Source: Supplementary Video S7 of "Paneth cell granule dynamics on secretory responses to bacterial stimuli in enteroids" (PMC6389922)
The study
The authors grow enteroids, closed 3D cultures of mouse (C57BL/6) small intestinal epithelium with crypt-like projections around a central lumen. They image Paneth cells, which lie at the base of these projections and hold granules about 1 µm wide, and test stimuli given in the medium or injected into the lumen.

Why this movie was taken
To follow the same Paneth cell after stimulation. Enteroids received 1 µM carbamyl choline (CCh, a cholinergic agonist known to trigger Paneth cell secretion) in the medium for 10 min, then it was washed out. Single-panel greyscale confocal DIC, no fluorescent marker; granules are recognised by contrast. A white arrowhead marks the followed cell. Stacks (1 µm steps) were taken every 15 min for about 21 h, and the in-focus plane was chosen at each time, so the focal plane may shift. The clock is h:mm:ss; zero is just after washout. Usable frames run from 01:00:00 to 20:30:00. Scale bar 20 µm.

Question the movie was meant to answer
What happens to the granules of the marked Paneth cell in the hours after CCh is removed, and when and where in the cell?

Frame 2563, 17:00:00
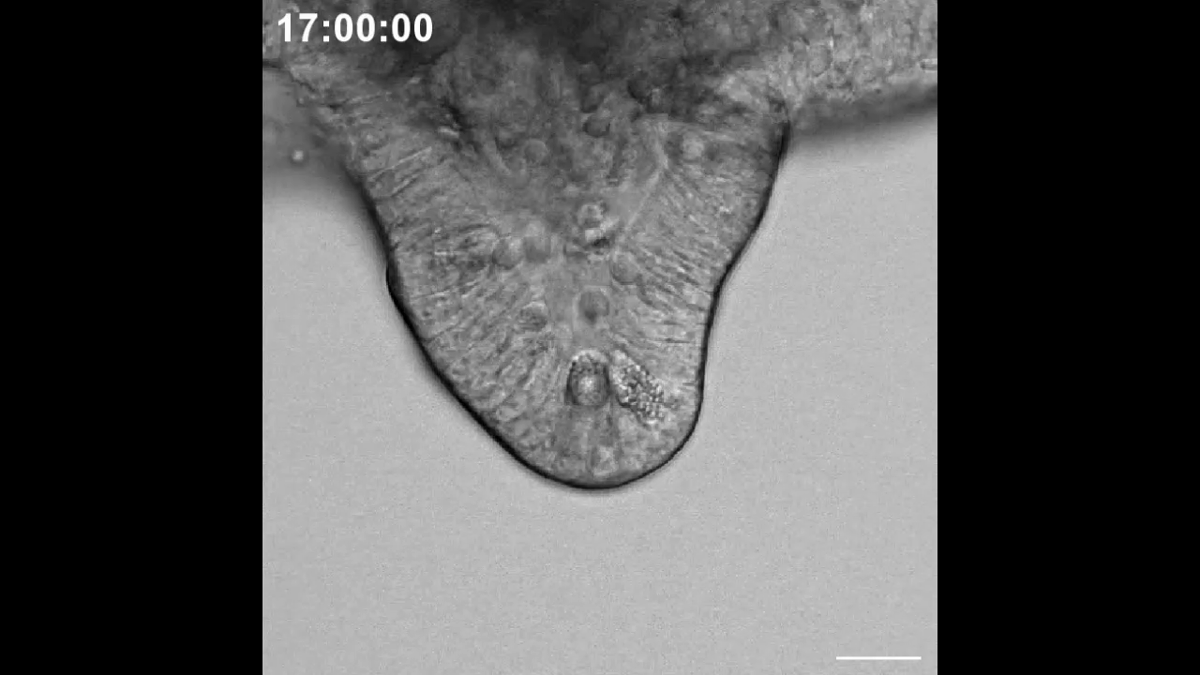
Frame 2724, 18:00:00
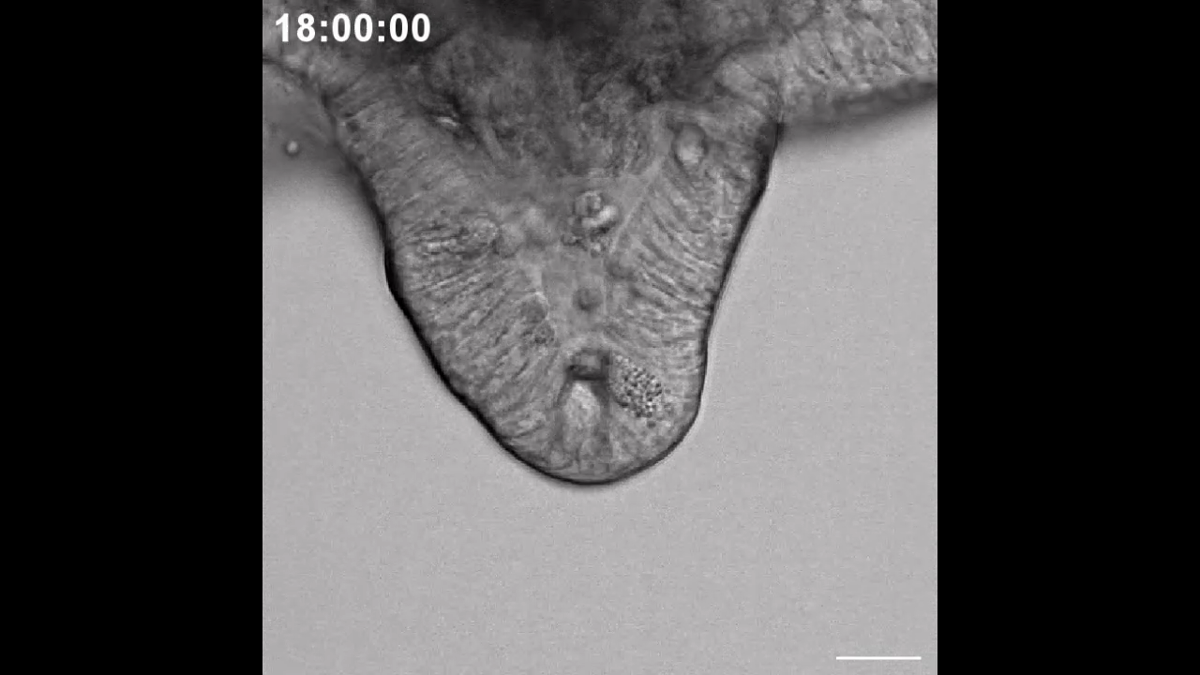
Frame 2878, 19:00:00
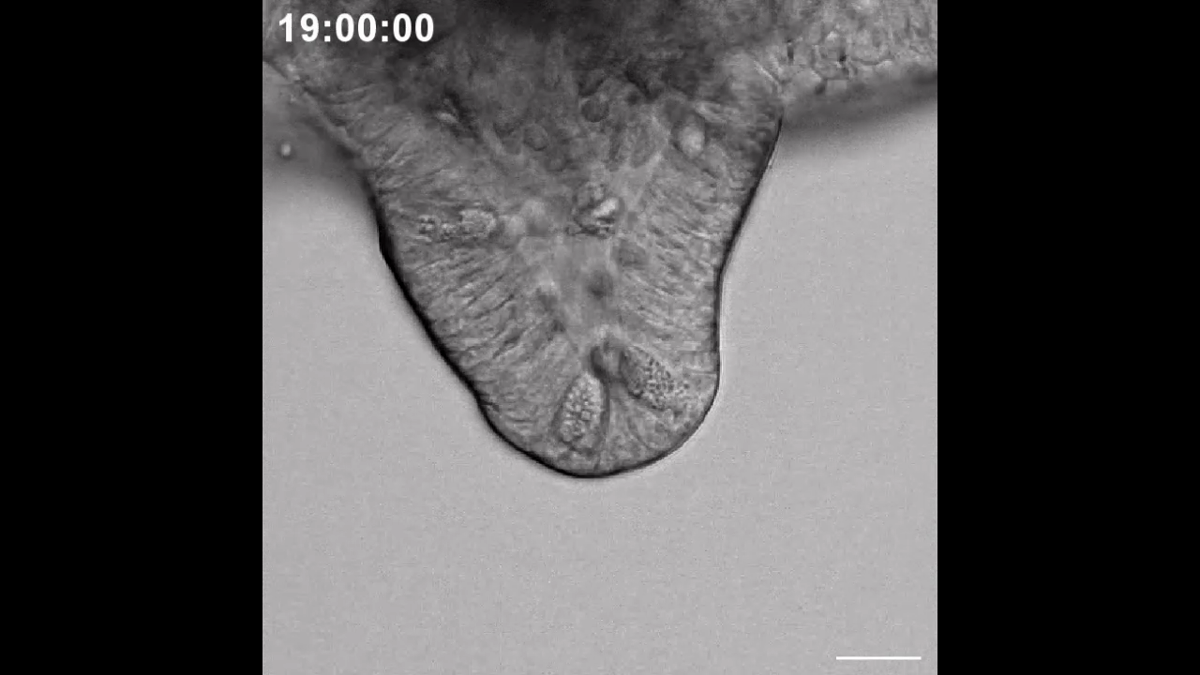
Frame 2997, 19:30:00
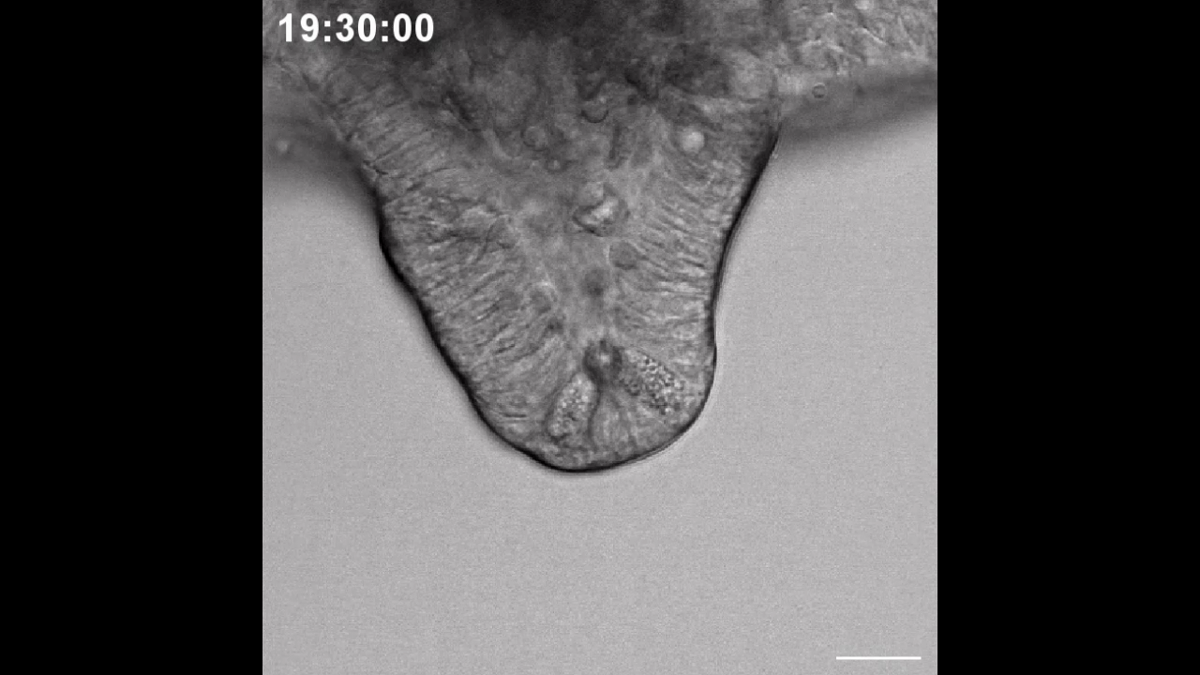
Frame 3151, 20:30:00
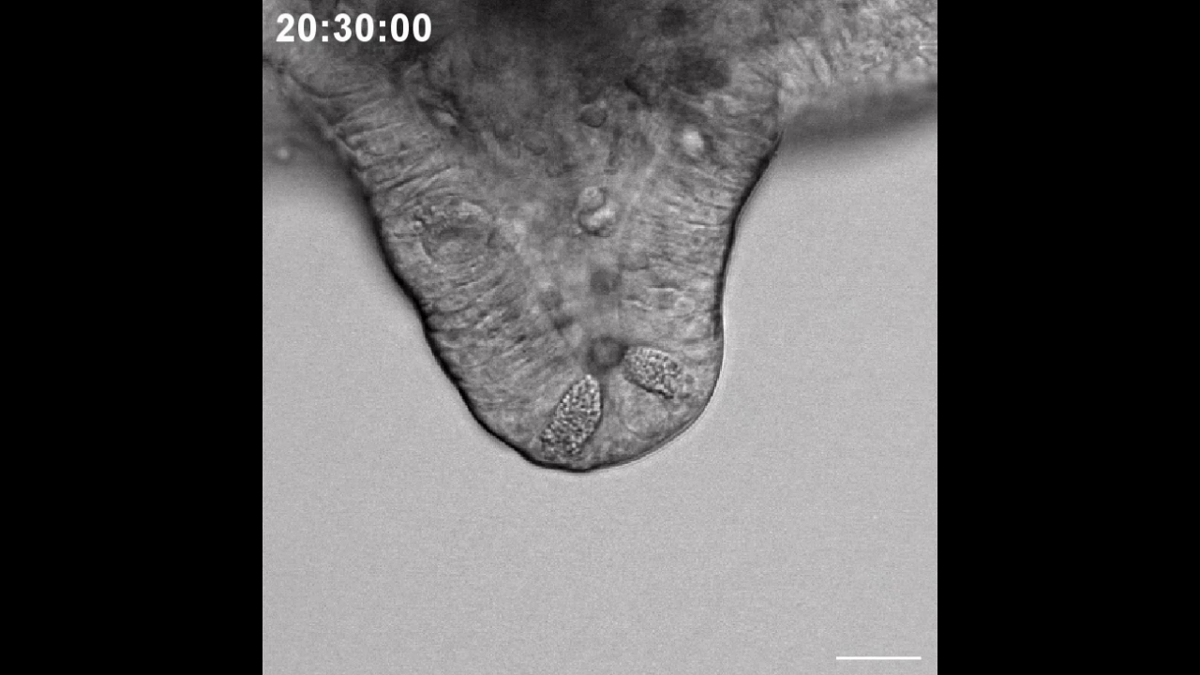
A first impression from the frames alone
Dome, cap, stalked ring, then round body: possible apical extrusion of a cell beside a retained Paneth cell. In the frames, the base neighbour's granule oval becomes a dark dome around a bright centre (16:45-17:45), then a dark cap over a clear area (18:00). From 19:00 to 20:00 a dark ring lies between the two store apices with a narrow dark stalk reaching basally. At 20:30 a rounder body remains at the lumen and the stalk is less evident. From 19:00 a granular oval occupies a more basal position. The notes treat the cap, the ring and the lost store mainly as focus effects. As an ordered series they also resemble a cell that condenses apically, stays tethered by a thinning basal process and rounds up at the lumen, as known for apical extrusion in intestinal epithelium. If so, the late oval could be a second Paneth cell revealed as the first leaves, about 17-20 h after CCh. This is inference. A tilted cell, a narrow lumen end or a plane change could give the same sequence, and the straight lower edge of the cap at 18:00 may partly come from compression.

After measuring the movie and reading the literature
A Paneth cell may slowly leave its crypt
In one cell in one movie, the granule-filled neighbour of the followed cell rose off the crypt base over about nine hours, lost its visible granules and ended as a dark round body at the lumen while a granule-filled oval appeared below it; this looks like a cell being squeezed out, but a single focal plane cannot prove it.

First, what is missing: the claim of extrusion needs unselected z-stacks, a membrane or death label, a view of the body free in the lumen, and unstimulated and low-light controls. None exists in the data, and the one sign I could test, a thinning or vanishing stalk, was not found. The case is one cell of two measured, in one bud.

Paneth cells live for weeks at the crypt base. This paper follows one after discharge and finds that it refills. The cell beside it does something else. For about nine hours its granule store sits like that of the marked cell, its lower edge 7-8 µm from the bud outline. Between about 9 and 11 h it becomes a compact oval. It then rises: the lower edge is 14.6 µm from the outline by 12.5-14 h and about 23 µm by 16-18 h, when granule contrast is poor; its centre moves from 16.6 to 26.6 µm. In the same images the marked store stays at 6.6-8.7 µm and its centre at about 16-19 µm. The kymograph shows a smooth climb, with an apical edge running into the later cap and ring. Every plane was chosen separately, yet one cell moves and the adjacent one does not, so focus alone is a poor account of the rise.

The late part is weaker. At 18:00 a pale oval lies between dark limbs under a flat cap; by 19:00 it shows sharp granules while the dark body persists above it. A second Paneth cell moving in fits, but so does a change of plane: the marked store also loses textured area then (161 to 85 µm²). The body darkens unevenly, with relative brightness 0.60, 0.73, then 0.51, stops rising after 19 h, and is never seen detached.

I put apical extrusion at about 0.6; a living cell pushed aside by its neighbour and plane selection are the main rivals. Displacement and loss of granule contrast are seen; death, detachment, the oval's identity and the cause are untested.

Fig 5a shows the same bud at 12, 18 and 21 h, including flat cap and rounded body, without comment in the passages read. The other movies last minutes and cannot test it. The nearest paper opened shows ablated crypt cells expelled while residents close the gap, and a review lists Paneth cell extrusion as known; the IFN-γ extrusion paper could not be opened. What remains new is a slow single case without added cytokine. CCh, ordinary turnover and light damage cannot be separated.

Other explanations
1. Living Paneth cell tilted or pushed apically as another wedges under it, no extrusion (about 0.18). For: crypt cells rearrange; the bud changes shape; the body stops at 25-27 µm and never detaches; dark line persists. Against: strong loss of granule contrast.
2. Focus or plane choice only (about 0.15). For: planes were hand-picked; the oval comes into focus between 18:45 and 19:00; late texture loss also affects the marked store. Against: the rise is smooth over more than 25 separately chosen planes while the marked cell beside it keeps its position. A mix is possible: true rise until about 17:30, plane change for the late oval.
3. Open lumen end or luminal debris (about 0.05). For: round bodies lie in the lumen. Against: apical edge continuous with the granular store; dot texture remains in the cap.
4. Mitotic rounding with a basal process (PMC5702049), <0.02: granules present, rise takes about 8 h.
5. Compression: the straight cap edge also appears in the Fig 5a still, so not the main cause.
Cause, if real: delayed CCh effect, chance turnover and light damage cannot be separated. The same field reports that high light dose drives enteroid cells toward apoptosis (PMC11567556); low laser power was stated here.

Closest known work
Nearest opened: PMC6054609, laser-ablated crypt-base cells, including single Paneth cells, are expelled to the lumen (debris moved towards the villi in 74/74 crypts) and existing cells restore the pattern in about 2 h. Same: luminal exit plus gap filling by resident cells. Differs: laser injury, in vivo, minutes to 2 h.
PMC9906427 (opened): review; Paneth numbers fall by cell death and/or extrusion into the lumen; lifespan about 2 months; IFN-γ causes degranulation and death. Makes this a known kind.
PMC4076587 (Farin 2014, Paneth cell extrusion controlled by IFN-γ): tried, not in the open collection, so known only by title and citation; it may already show similar images.
PMC8570691 (opened): IFN-γ kills Paneth cells via mTORC1; no CCh.
PMC5702049 (opened): basal-process tethering of mitotic cells in organoids.
PMC11567556 (opened): phototoxicity in enteroids.
Left as new: only the slow course (about 8-9 h) of one case without added cytokine, and a loaded oval below it soon after.

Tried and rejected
Whole-bud drift: the bud base moves by many µm, but distances were taken to the outline with the marked cell as control. Texture area as store size was dropped after 14 h because the mask collapses (condensation and defocus look alike), and it also falls in the marked cell after 18 h. Mean intensity as a sign of steady condensation was rejected: it rises again to 0.73 at 16 h. Dark-blob area (53-96 µm²) was dropped because it mixes cell and store borders. Stalk line profiles show no thinning or rupture. A linear fit failed on missing values, so no slope is given. Centres were placed by hand every few time points and interpolated, which smooths the centre tracks; the segmented gap and the kymograph are the more independent evidence.

